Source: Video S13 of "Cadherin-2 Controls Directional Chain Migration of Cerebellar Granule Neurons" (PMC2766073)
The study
The authors film granule cells in the cerebellum of living zebrafish embryos by confocal time-lapse, and test what the adhesion molecule Cadherin-2 does in their migration. The cells are born in the upper rhombic lip.

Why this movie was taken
It shows gata1:GFP granule cells in a pac-/-R embryo, a cadherin-2 null mutant injected with cadherin-2 mRNA at the 1-cell stage to rescue early neurulation; Cadherin-2 protein is severely reduced by 48 hpf. A companion movie shows wild-type cells. GFP fills the granule cells and outlines their shape; Centrin2:tdTomato, expressed mosaically, marks the centrosome (CS). LE means leading edge. Title cards read "63hpf" and "LE/CS tracings", with LE in blue and CS in green, so traced positions probably accompany that card. Display colours of the raw images, orientation, frame interval and scale are not stated; the paper's leading edge and centrosome analysis covered 90 min.

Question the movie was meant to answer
How do the centrosome and the leading edge move over time, relative to each other, in granule cells lacking Cadherin-2?

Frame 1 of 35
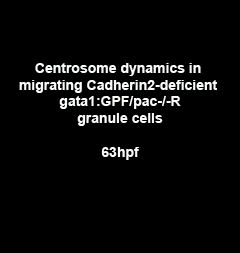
Granule cells in this zebrafish embryo are born in the upper rhombic lip and migrate out through the developing cerebellum, each extending a leading edge and then bringing its cell body along behind. In other migrating neurons, the centrosome organises the microtubules that link the leading process to the nucleus; it often advances ahead of the nucleus, and microtubule motors and actomyosin help the soma follow. Cadherin-2 binds neighbouring cells together through its extracellular domain and couples to actin through catenins, so it could give a migrating cell both traction and a directional cue for placing its centrosome.

The experiment removes most of that adhesion. The pac-/-R embryo received cadherin-2 mRNA to carry it through early neurulation, but its Cadherin-2 protein is severely reduced by 48 hpf, so at the stated 63 hpf the granule cells should be migrating largely without it. GFP will report cell shape and leading edge, and Centrin2:tdTomato the centrosome. If Cadherin-2 helps orient the cell, the centrosome may fail to keep facing or following the leading edge; if not, the two should stay coordinated.

This opening title gives only genotype and stage; no cells are visible, so their polarity and motion are still unknown.

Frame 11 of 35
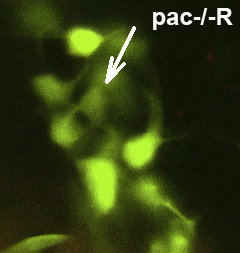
Without much Cadherin-2, these granule cells can still polarise and grow processes, so the loss has not simply left them round and inert. Several GFP-filled somata taper into one, and a rounded one carries two: a thick curved process and a much finer one nearly at right angles to it. Neighbours extend theirs in different directions, one toward a separate small cluster of cells. That scatter would fit a weakened shared directional cue, but wild-type cells at one instant might also look varied, and a still image cannot tell leading from trailing processes.

The centrosome is harder to place. A faint speck, possibly Centrin2:tdTomato, lies within the dim cell just beyond the arrow tip, probably the cell being followed; other specks fall outside GFP-filled cells and could be unlabelled neighbours' centrosomes or noise. In the brightest somata, saturated GFP could hide a centrosome. As these are the first cells shown, neither migration nor centrosome-leading edge coordination can be judged yet.

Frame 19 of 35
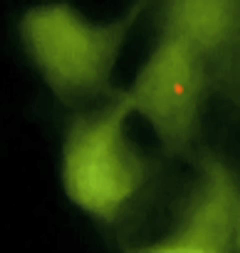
The marked granule cell now shows one compact Centrin2:tdTomato focus inside its dim GFP-filled body, which strengthens the earlier guess that the faint speck was its centrosome. The same neighbours surround it in this enlarged view, and allowing for the magnification, neither the centrosome nor the somata have clearly shifted. The sharper focus probably reflects display or smoothing rather than centrosome maturation.

This cell is drawn out in two directions, either of which could be its front. One is the narrow strand joining it to its rounder neighbour, which might equally be the neighbour's process. The other is a taper that leaves the soma on the far side of the unlabelled gap and fades outward. The centrosome lies off-centre, away from the strand and still within the soma rather than at the root of the taper. Migrating mouse granule neurons move the centrosome into the proximal leading process before the nucleus follows [PMC4289176], and by that standard it has not advanced toward either end. That could mean poor anchoring of microtubules without Cadherin-2, or simply a resting phase, so only its motion can tell.

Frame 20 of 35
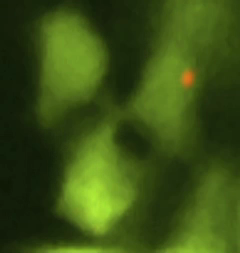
The centrosome is moving inside the marked cell rather than being carried along with it. The somata around it, and the gap beside the narrow strand, have all shifted the same general way, probably tissue or sample drift, but the Centrin2:tdTomato focus has gone the opposite way, from well inside the GFP-filled body to its edge. Such a shift could come from dynein pulling on microtubules from a new cortical site, though cell rotation or a focus change could mimic it.

The move takes the centrosome farther both from the strand and from the tapering end on the far side of the gap. Whichever of these is the leading process, the centrosome is retreating from it, which would fit a weakened link without Cadherin-2; only a front hidden among the dim GFP beyond the soma would make this an advance. A single backward step could also occur in a normal neuron. The two unmarked neighbours also change outline, the rounder one becoming more angular, so their cortices probably remain active. The brighter GFP is shared by the background, so it does not show increased expression.

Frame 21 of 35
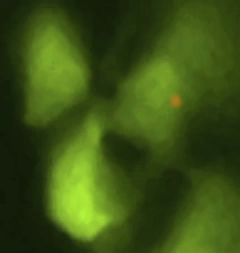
The centrosome of the marked cell is shifting back and forth rather than steadily advancing. Measured against the surrounding somata, which drift together again, the Centrin2:tdTomato focus has slid along the cell margin toward the tapering end, undoing much of its last displacement, but it stays on the side away from the strand. Competing dynein pulls from different cortical sites could produce this wandering, though cell rotation could too; its dimming probably reflects a focus change.

The bright neighbour is remodelling more strongly: its soma narrows and one flank loses its GFP-filled bulge, while a distinct neck runs into the strand and a small bump appears at the opposite end. Actomyosin contraction at the cortex would explain this, although a change of focal plane could contribute. The strand now looks more like this neighbour's process than the marked cell's. That leaves the taper, which continues as a faint extension past the gap, as the better candidate for the marked cell's front. If so, the centrosome first backed away from the front and is now returning toward it, so the two are not moving in step, but one reversal is too little to call them uncoupled.

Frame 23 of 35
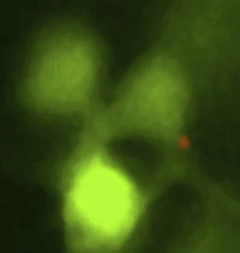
The centrosome of the marked cell now advances persistently, in two successive steps the same way, and sits beyond the brighter GFP-filled soma. Each step is about as long as the one before, so it has become directed rather than faster. The cell's own soma and the neighbour across the strand shift no more than about a third as far, so drift cannot account for it. The Centrin2:tdTomato focus first reaches the tapering corner of the soma, then the root of the faint extension running between two unlabelled gaps. If that extension is the leading process, as its taper suggests, the centrosome has moved ahead of the soma, probably pulled by dynein on microtubules anchored farther forward or carried by myosin-driven actin flow, as proposed for mouse granule neurons [PMC4289176]. Forward centrosome movement would then survive with little Cadherin-2. A neighbour's centrosome is less likely, since only one focus is visible at each step.

The bright neighbour keeps its narrow, necked shape at first, then becomes compact and rounded, as cortical contraction could produce. However, its GFP is saturated and another soma also rounds and blurs, so a focal shift may contribute. The strand now merges with a tapering arm of the marked cell, so assigning it to the neighbour was premature.

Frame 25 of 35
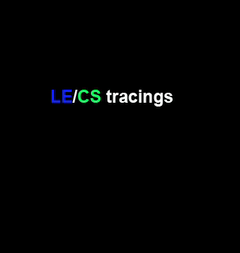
The centrosome gives up its advance in one step. In the last view before the card introducing the tracings, the Centrin2:tdTomato focus has left the root of the faint extension and lies at the opposite margin of the soma, level with where it was when first seen. It covers more than twice the distance of any earlier step, while the nearby somata drift only a little and not that way. The extension it left remains, still tapering outward past the enlarged gap, so the cell has not simply withdrawn its process and taken the centrosome back with it. The soma itself has flattened and now stretches toward the strand, so rotation or reshaping of the cell body may have carried part of the movement.

If the extension is the leading process, the link holding the centrosome forward has slipped before the soma could follow. Mouse interneurons lacking N-cadherin, the counterpart of Cadherin-2, likewise show fast, large centrosome movements from the front to the rear of the nucleus [PMC4522564]. Loss of microtubule anchoring near the front, or a stronger dynein pull from the rear cortex, could each do this. The bright neighbour stays compact, so its rounding was not a momentary flicker. The tracings announced here should show whether the leading edge reversed as well.

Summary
Granule cells migrate from the upper rhombic lip by extending a leading edge and bringing the soma after it. In mouse granule neurons the centrosome enters the proximal leading process first, positioned by dynein and actomyosin, and the nucleus follows [PMC4289176]. With Cadherin-2 severely reduced at 63 hpf, these cells still taper and bear processes pointing in different directions (frame 11). The film holds only six successive enlarged views (frames 19–24), replayed with tracings in frames 30–35. Interval and scale are unstated, so I give ratios.

In the marked cell, the Centrin2:tdTomato focus lies inside the soma at frame 19 and backs to its margin, against the neighbours' shared drift, at frame 20. It then advances through frames 21, 22 and 23 to the root of a faint extension, and at frame 24 jumps back to the opposite margin of the soma in one step. The tracings place the leading edge near the end of that extension, away from the strand shared with a bright neighbour. The soma shows no comparable advance. The bright neighbour becomes angular, narrows into a neck, then stays compact and round, probably through cortical contraction, though focus and saturation contribute.

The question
In this Cadherin-2-deficient cell the centrosome and leading edge do not keep step. Their separation, taken as 1 at frame 19, is about 1.1, 0.95, 0.75 and 0.5 at frames 20–23, then about 1.35 at frame 24, the widest of all. The approach is real centrosome advance beyond the drift. In the last step the two part: the traced edge swings outward while the centrosome falls back. The edge's net displacement is close to the surrounding drift, so neither it nor the centrosome makes lasting progress. In the companion wild-type movie, the centrosome also wavers, but its net path is toward the leading edge and the separation ends at less than half its starting value. The contrast fits Cadherin-2 helping to hold the centrosome forward rather than to move it there. It is one hand-traced cell per genotype, in projection, so it illustrates that role without proving it.

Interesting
1. The centrosome reaches the base of the leading process and then slips back (frames 23–24) while the process persists. Mouse interneurons lacking N-cadherin show similar front-to-rear centrosome excursions [PMC4522564]. Microtubules may be captured near the front but not stably anchored there without Cadherin-2. Confidence is high for the reversal and low to moderate for its cause, as cell rotation could contribute. Membrane, nuclear and microtubule-tip labels in z-stacks, with local restoration of Cadherin-2, would test this.

2. The bright neighbour narrows, then rounds and stays round (frames 20–24). This could be a contraction cycle during migration, or rounding before division. Confidence is low to moderate, because focus and saturated GFP also alter its outline and it reaches the border of the view. A histone marker and a myosin reporter in unsaturated stacks would separate these.

3. A thin strand seems to join the marked cell and this neighbour, on the side away from the leading edge, through frames 19–23, and the marked soma stretches toward it at frame 24. Residual Cadherin-2 or another adhesion molecule could maintain contact and pull the soma rearward. Confidence is low, since overlapping processes would look the same. Two-colour mosaic membrane labelling, followed by laser cutting of the strand, would show whether it is a contact and whether it bears tension.

